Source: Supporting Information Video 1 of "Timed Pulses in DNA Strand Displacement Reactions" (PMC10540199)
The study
The authors build cell-free reactions from synthetic DNA and RNA strands and use two enzymes that act on nucleic acids, RNase H (degrades RNA paired with DNA) and UDG (removes uracil bases from DNA), to try to control the timing of strand displacement. No cells or organisms are filmed.

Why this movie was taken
It is an application test in a 96-well plate, using two reaction systems run together. Wells hold fixed amounts of both target duplexes (50 nM) and RNA input strands (150 nM), with differing concentrations of the two blocker strands; RNase H and UDG are added at the same time at 30 °C. The text says enzymes go into desired wells, the figure legend says all wells. Red reports the RNase H system, green the UDG plus RNase H system; fluorescence rises when an output strand is displaced from its duplex. Red is on the left and green on the right, probably the same plate in two channels (not stated). No clock or scale bar is visible in the frames supplied; the frame interval is not given.

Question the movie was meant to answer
How does fluorescence in each colour change across the wells over time, and in which wells?

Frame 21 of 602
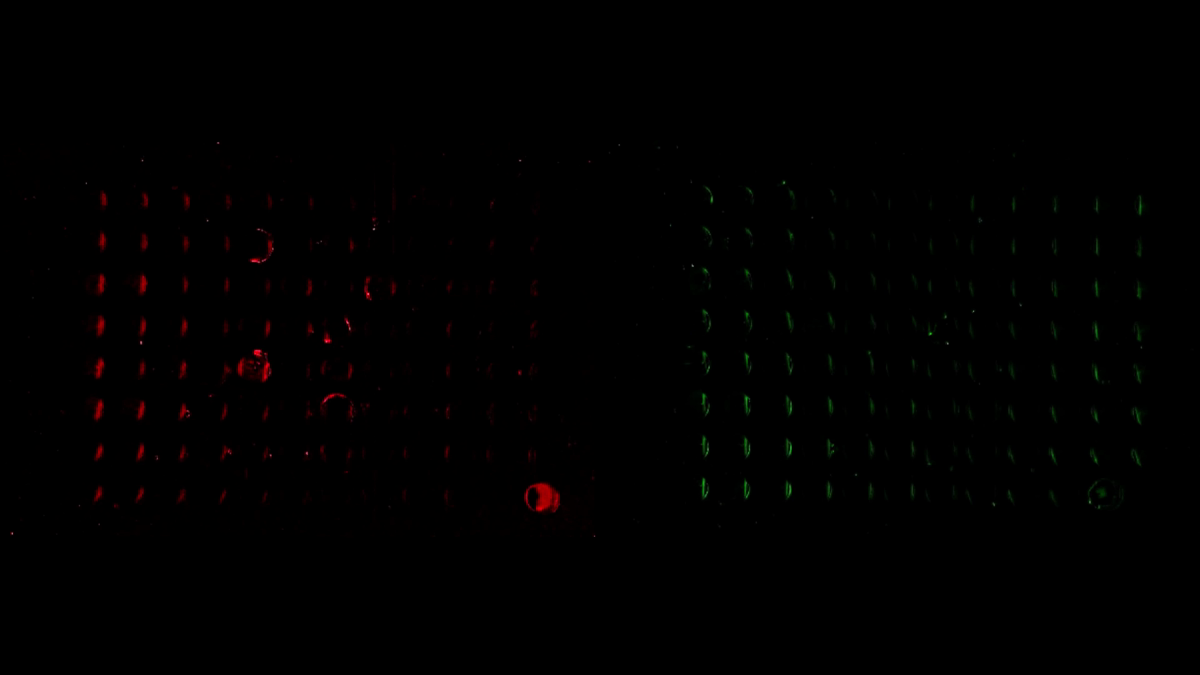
This cell-free system consists of duplex DNA targets, RNA inputs, blocker strands and two enzymes. Normally an input binds its target by a short exposed stretch and displaces the output strand, which raises fluorescence. The blockers presumably hold inputs away from their targets until an enzyme destroys them: RNase H by cutting RNA paired with DNA, UDG by excising uracils so that a DNA blocker loses its grip. RNase H could also attack an RNA input once it is paired with target DNA, so a signal may not be permanent. With targets and inputs fixed, the test is whether blocker dose and enzyme specificity set when each system fires in each well.

For now, most target duplexes appear intact, with outputs still bound: most wells are dark in both channels except for thin arcs at their edges. Because these arcs repeat in every row and vary smoothly across the columns, they are probably glare from well walls rather than displaced output. The RNase H reporter fills one corner well and marks a few central wells, mostly as partial rings; the UDG plus RNase H reporter shows one faint ring near the same corner. These could be early displacement, but bubbles or liquid surfaces remain possible from a single frame.

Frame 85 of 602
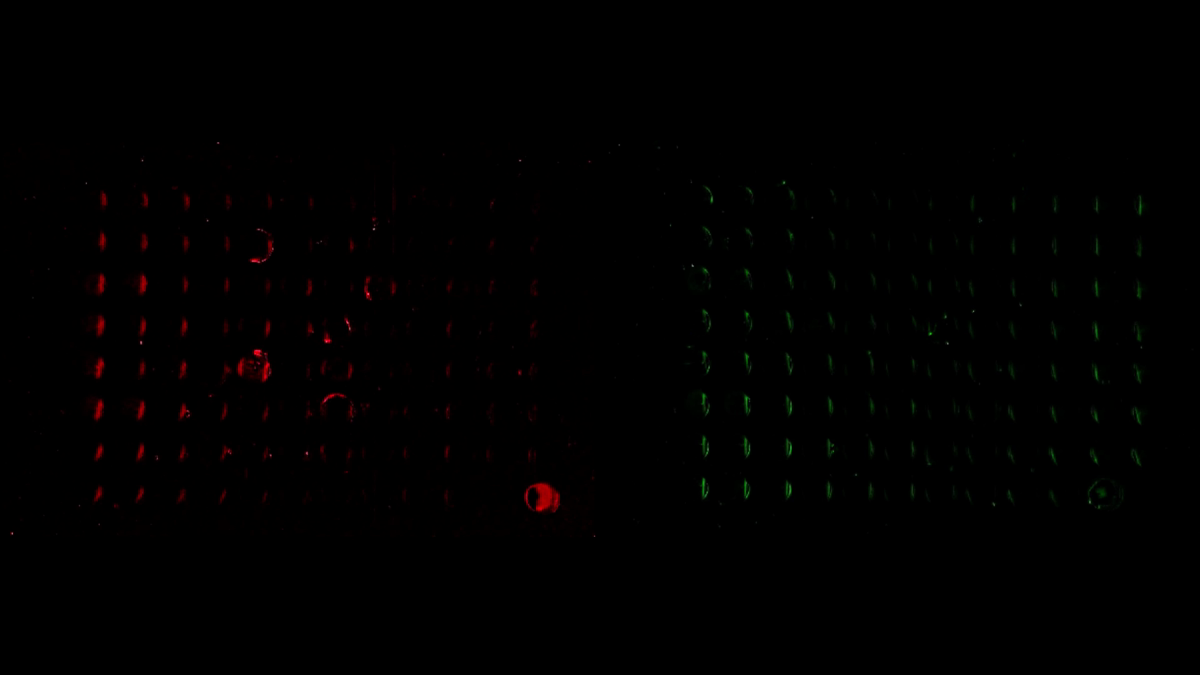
Both reaction systems look silent, so outputs probably remain bound to their targets. Well interiors are dark apart from a trace in column one at the very end, in the RNase H wells of the middle rows and the UDG plus RNase H wells of rows three and six, too weak to call displacement yet.

The silence says little about delay, because this stretch repeats one still picture and so gives a single time point. Inputs outnumber each target three to one, and blockers holding them back is the likeliest reason for intact duplexes. It is not the only one: in other work, the rate at which RNA invades a DNA duplex varies more than ten-thousand-fold with base order (PMC12167940), so slow invasion, or a picture taken before the enzymes were added, remain possible.

For the same reason, the corner well and central partial rings cannot be judged constant here. They could still be bubbles, surface reflections or early displacement.

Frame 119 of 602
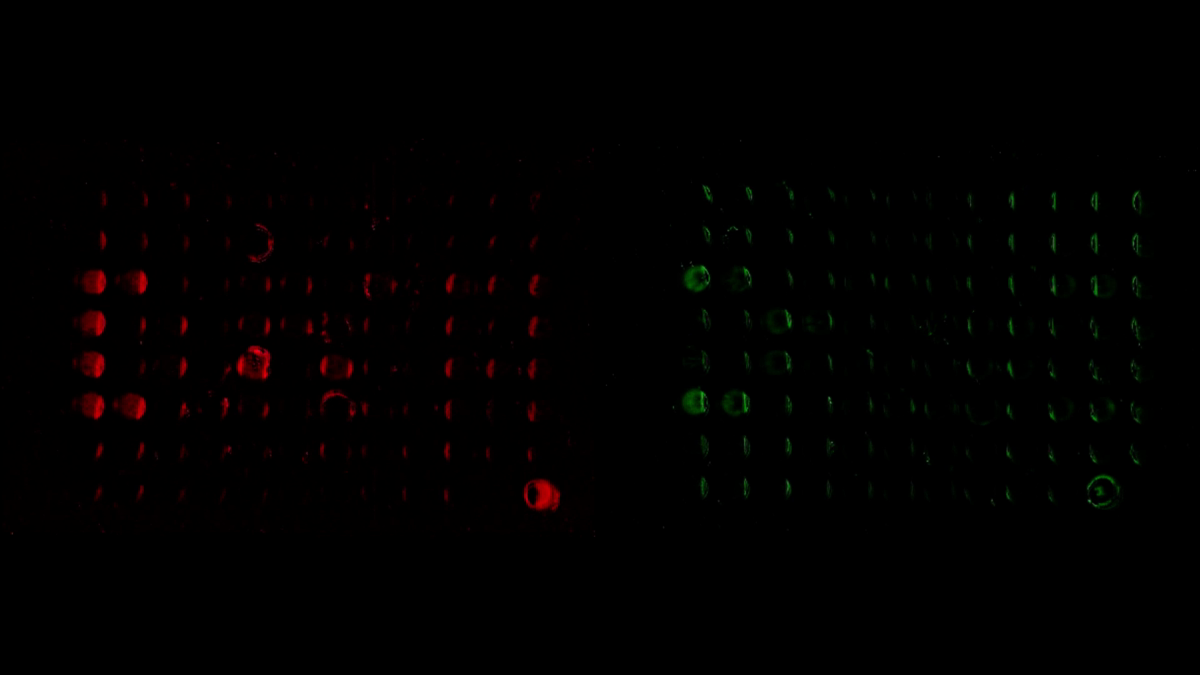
The two systems have displaced output, each in its own subset of wells. The RNase H reporter fills the first-column wells of the four middle rows and the second-column wells of rows three and six. UDG plus RNase H fills rows three and six of the same two columns, more weakly, and very faintly the inner two rows of column three.

Blocker in these wells has probably fallen low enough to leave excess input free, and that input then displaces output. The apparent pace is not reaction rate, though: both reporters, and even dust specks, change by the same fraction from frame to frame, as in a cross-fade between two pictures. The frames therefore show which wells have fired, not how quickly or in what order.

Assuming the halves match, the inner two rows show RNase H signal in column one and UDG plus RNase H signal in column three, which argues against bleed-through and for independent control. Two fifth-row wells, in columns five and seven, also fill in the RNase H channel, so not everything there was static glare. No filled well has clearly dimmed, so input loss is not yet visible.

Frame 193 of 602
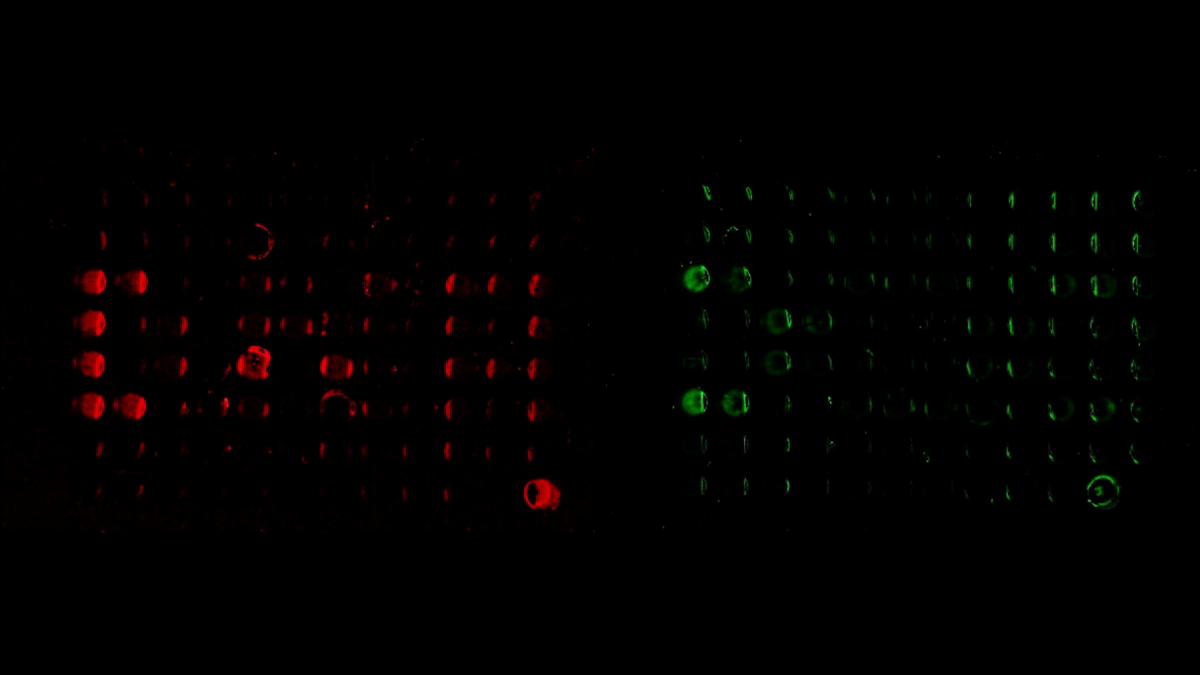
The first wells to fire hold displaced output, and a second set has begun to fill. Column-one RNase H wells reach a strong, even signal, the third-row well of column two is about half as bright, and UDG plus RNase H is strong in column one, weaker in column two. Levelling here is not evidence that duplex or input has run out: the signal stops rising in every well at once, and most of the interval repeats one picture.

UDG plus RNase H has strengthened in the inner two rows of column three, with a trace in column four of the fourth row. Faint RNase H signal also enters those column-three wells and several wells of columns ten to twelve. Both systems therefore probably run in column three, with UDG plus RNase H ahead: the reverse of column one, though dye brightness may differ. Independently chosen blocker doses explain that better than differences in overall enzyme activity.

New signal stays within the middle four rows, so the dark outer rows may be unloaded, or may hold much more blocker. No filled well dims, so loss of RNA input followed by output rebinding is not evident.

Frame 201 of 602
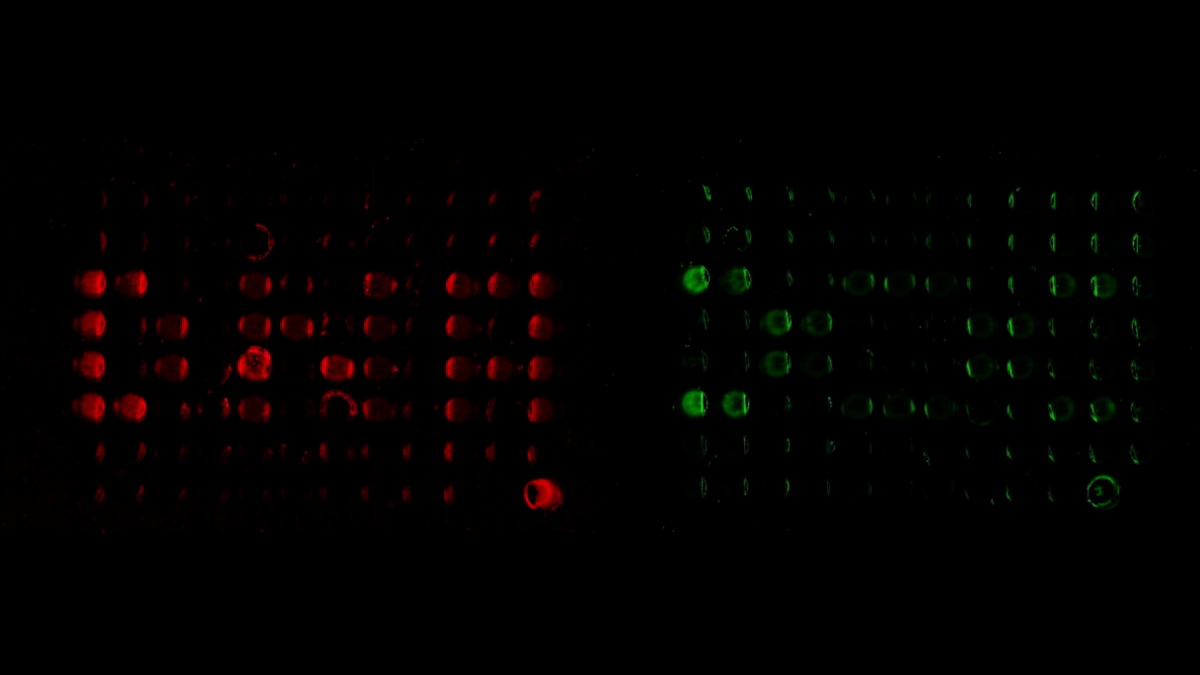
A large third group of wells now shows displaced output. Across columns five to twelve of the middle four rows, RNase H signal fills wells that were barely lit, while UDG plus RNase H appears more faintly in a different, overlapping set; column three strengthens in both systems. The order among these wells is unresolved, because all of them, and dust specks too, change by the same fraction per frame, as in a cross-fade between two pictures. Their blocker need only have fallen below the input-release threshold some time since the previous picture; neither similar doses nor a shared trigger is needed.

The layout is deliberate: RNase H wells now spell "DNA", and UDG plus RNase H wells form two undulating lines, probably a helix. Some wells show only one signal although all hold both targets and inputs, so high blocker probably still locks the other system.

Column-one RNase H wells do not join the rise, which argues against a simple gain change, and those of rows four to six slip slightly. That could be the first loss of RNA input, but is too small to call reversal.

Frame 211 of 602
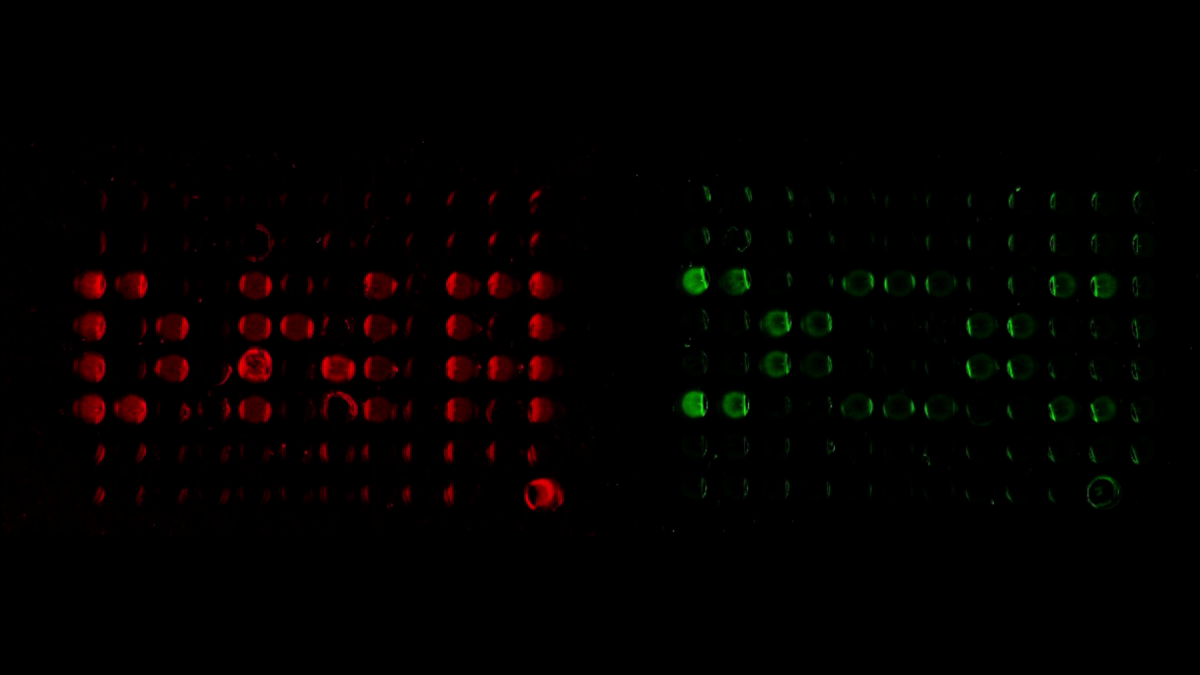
RNase H output keeps appearing in the late wells without recruiting new ones. In columns five to twelve the RNase H reporter brightens by roughly half to double, though most wells remain below column one. UDG plus RNase H also strengthens, with clearer rings in columns five to eleven and more signal in columns one to three. All wells advance by the same fraction, so the frames show more displaced output than before but not its rate. The weaker signal of the second system could reflect less input released or simply a weaker dye or detection, so brightness cannot be compared between the two.

The set of active wells is unchanged: column four of the inner two rows and column twelve each still report only one system. Neither system leaks noticeably where it is silent, which is consistent with unlike blocker doses setting each independently.

Column-one RNase H wells behave differently from the rest. The third-row well holds while rows four to six fall by several per cent, even as the neighbouring letters brighten. RNase H may already be cutting RNA input on target DNA there and letting output rebind, but the loss is still small.

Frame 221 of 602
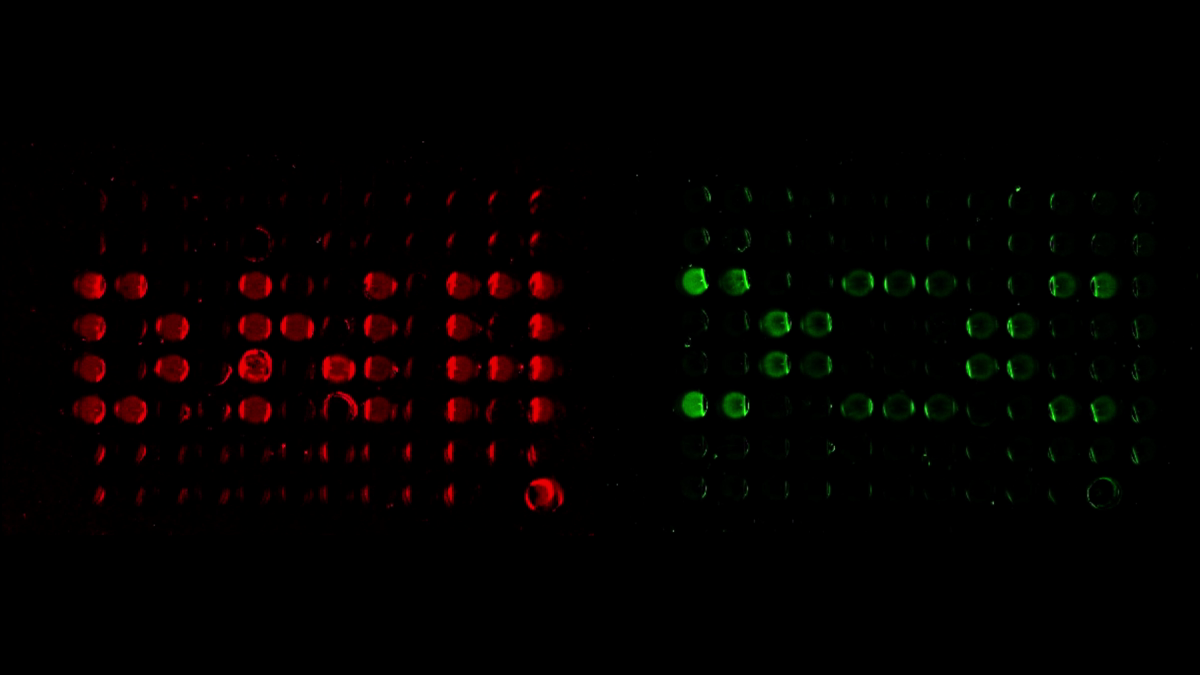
Late RNase H wells gain still more displaced output, with no new well joining. In columns five to twelve their signal rises by roughly a fifth to a half, about the same step as before, so nothing here suggests that free input or blocker destruction is running out. UDG plus RNase H gains too, modestly in column one and proportionally more in its faint middle and right-hand wells. The steady step is again that of a fade between two pictures rather than a reaction rate.

Silent wells remain silent in each system, consistent with remaining blocker still holding input there. Column-one RNase H wells of rows four and five fall further, by about a tenth, while the third-row well holds. Wall glare in silent rows rises rather than falls over the same frames, so this looks like a small, well-specific loss and hints at RNase H cutting input where displacement came first.

The constant bright corner marks lie one column apart in the two halves, and the ring in the second row also differs, so well-by-well comparison between the systems is uncertain; the halves could even be separate plates.

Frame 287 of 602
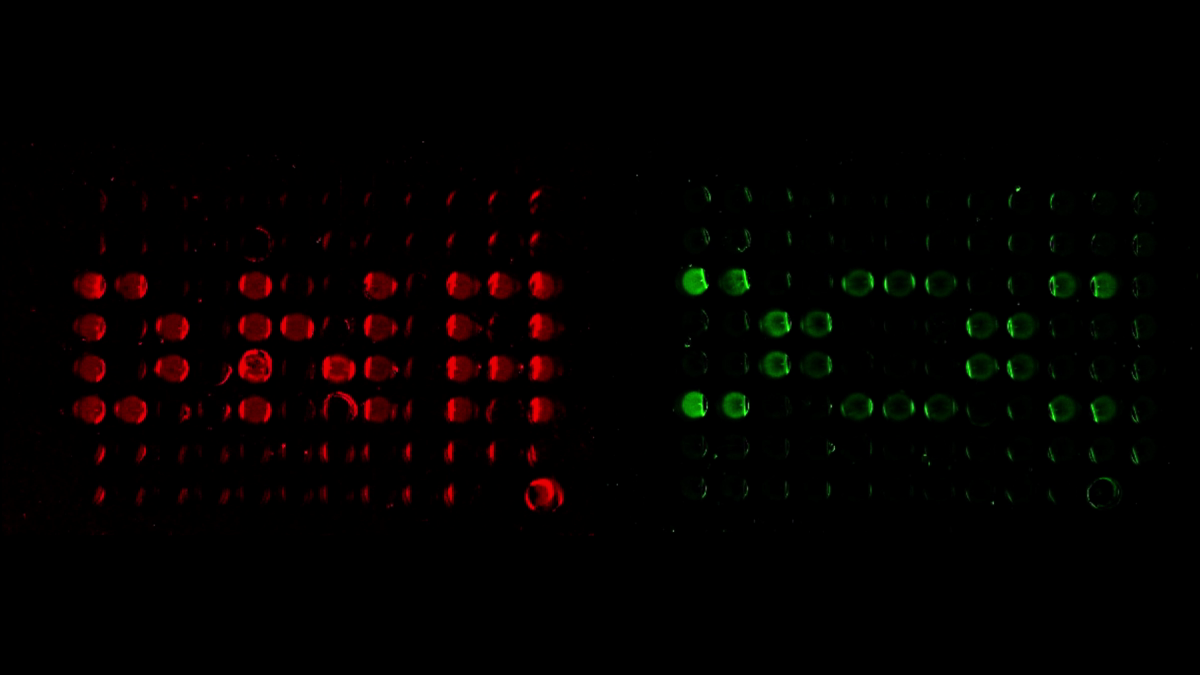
The reactions cannot be followed over this stretch, because almost all of it repeats one picture with every well unchanged. It shows a state, not a plateau: the RNase H letters and the UDG plus RNase H helix are both fully marked out, and nothing can be said about whether displacement has stopped, whether input has run out or whether RNase H is destroying input.

The state itself is informative. Late RNase H wells are now nearly as bright as column one or brighter, so much of their duplex has probably been opened. UDG plus RNase H remains several-fold weaker in its middle and right-hand wells than in column one. All wells hold equal targets, so full displacement should give equal signal; incomplete displacement could explain the gap, though uneven lighting or viewing angle may contribute.

Wells silent in one system are still silent, which fits much more blocker there.

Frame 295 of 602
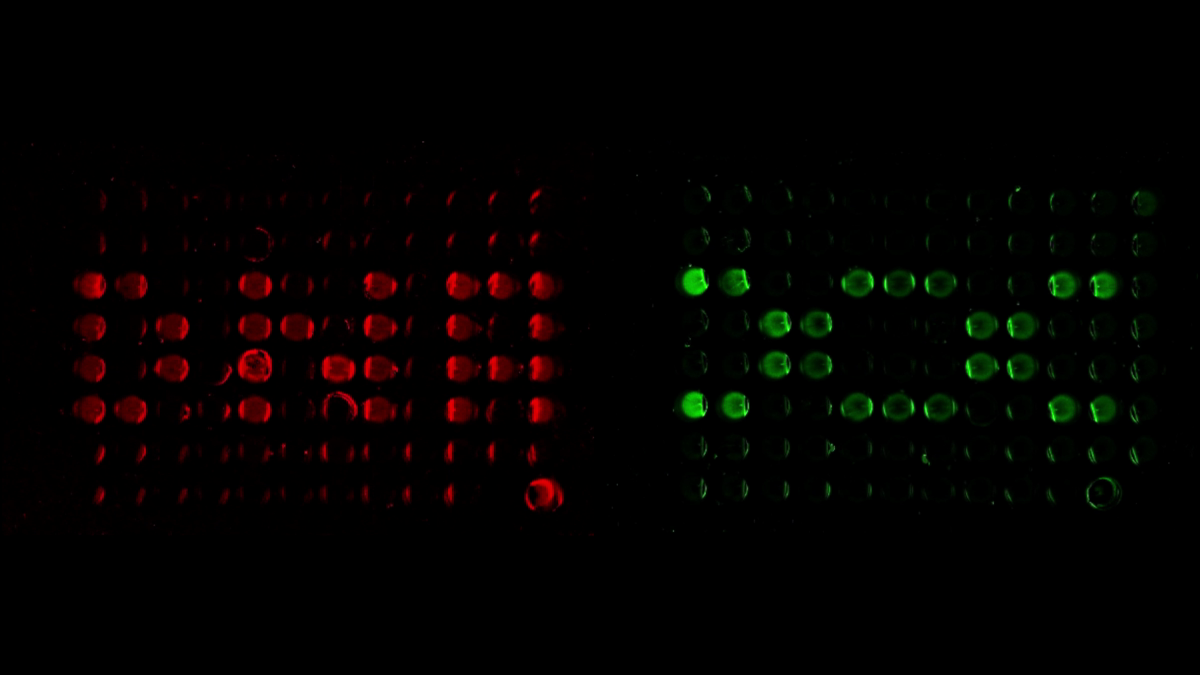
The two systems now move in opposite directions in many wells: UDG plus RNase H has displaced more output, while RNase H wells that fired early are losing signal. UDG plus RNase H strengthens in every helix well, including column one, and most in proportion in columns four to eleven. The late wells therefore still held intact duplex, opened as input was freed, probably after UDG stripped uracils from the blocker. Wall glare in silent lower rows also rises, so brighter imaging probably adds to the gain, but the late wells rise too much in proportion for that alone.

In the RNase H system, columns two and three, rows four and five of column one and the fourth-row well of column six each fall by about a fifth to a third, while two column-ten wells, in rows three and six, brighten. A lighting change should not do both, so this is probably reversal: RNase H cuts RNA input on target DNA and output rebinds, while displacement continues in some late wells.

The top well of column twelve also fills faintly in the UDG plus RNase H channel, outside the pattern. It could be leaking blocked input, or background.

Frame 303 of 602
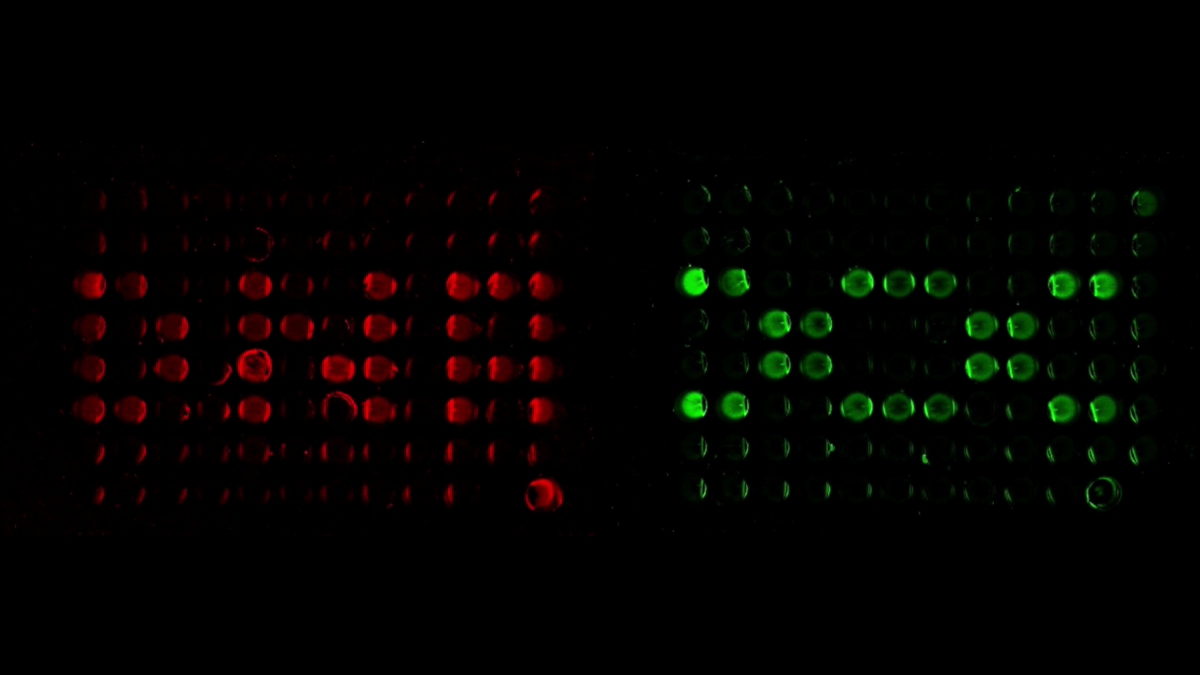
The UDG plus RNase H system holds more displaced output in all its wells, and the RNase H system continues to reverse in the first letter and part of the second. The helix gains about as much as before: column one rises by a fifth or less, while wells in columns five to eleven gain up to a half. No new well in the pattern joins, so blocker still appears to hold elsewhere. The top well of column twelve nearly doubles, which makes slow leak of blocked input more plausible than static background.

RNase H signal drops by about a third in the third-row well of column two and by a quarter or more in rows four and five of column one and the fourth-row well of column six. Column three also weakens. Column eight holds, and column ten rises in rows three and six but falls in rows four and five. Such opposite changes between neighbours are hard to blame on bleaching or lighting. RNase H acts only on RNA paired with DNA (PMC13046739), so it probably cuts input once that input sits on its target, and output then rebinds.

The even step in every well is that of a fade, so relative speeds cannot be read.

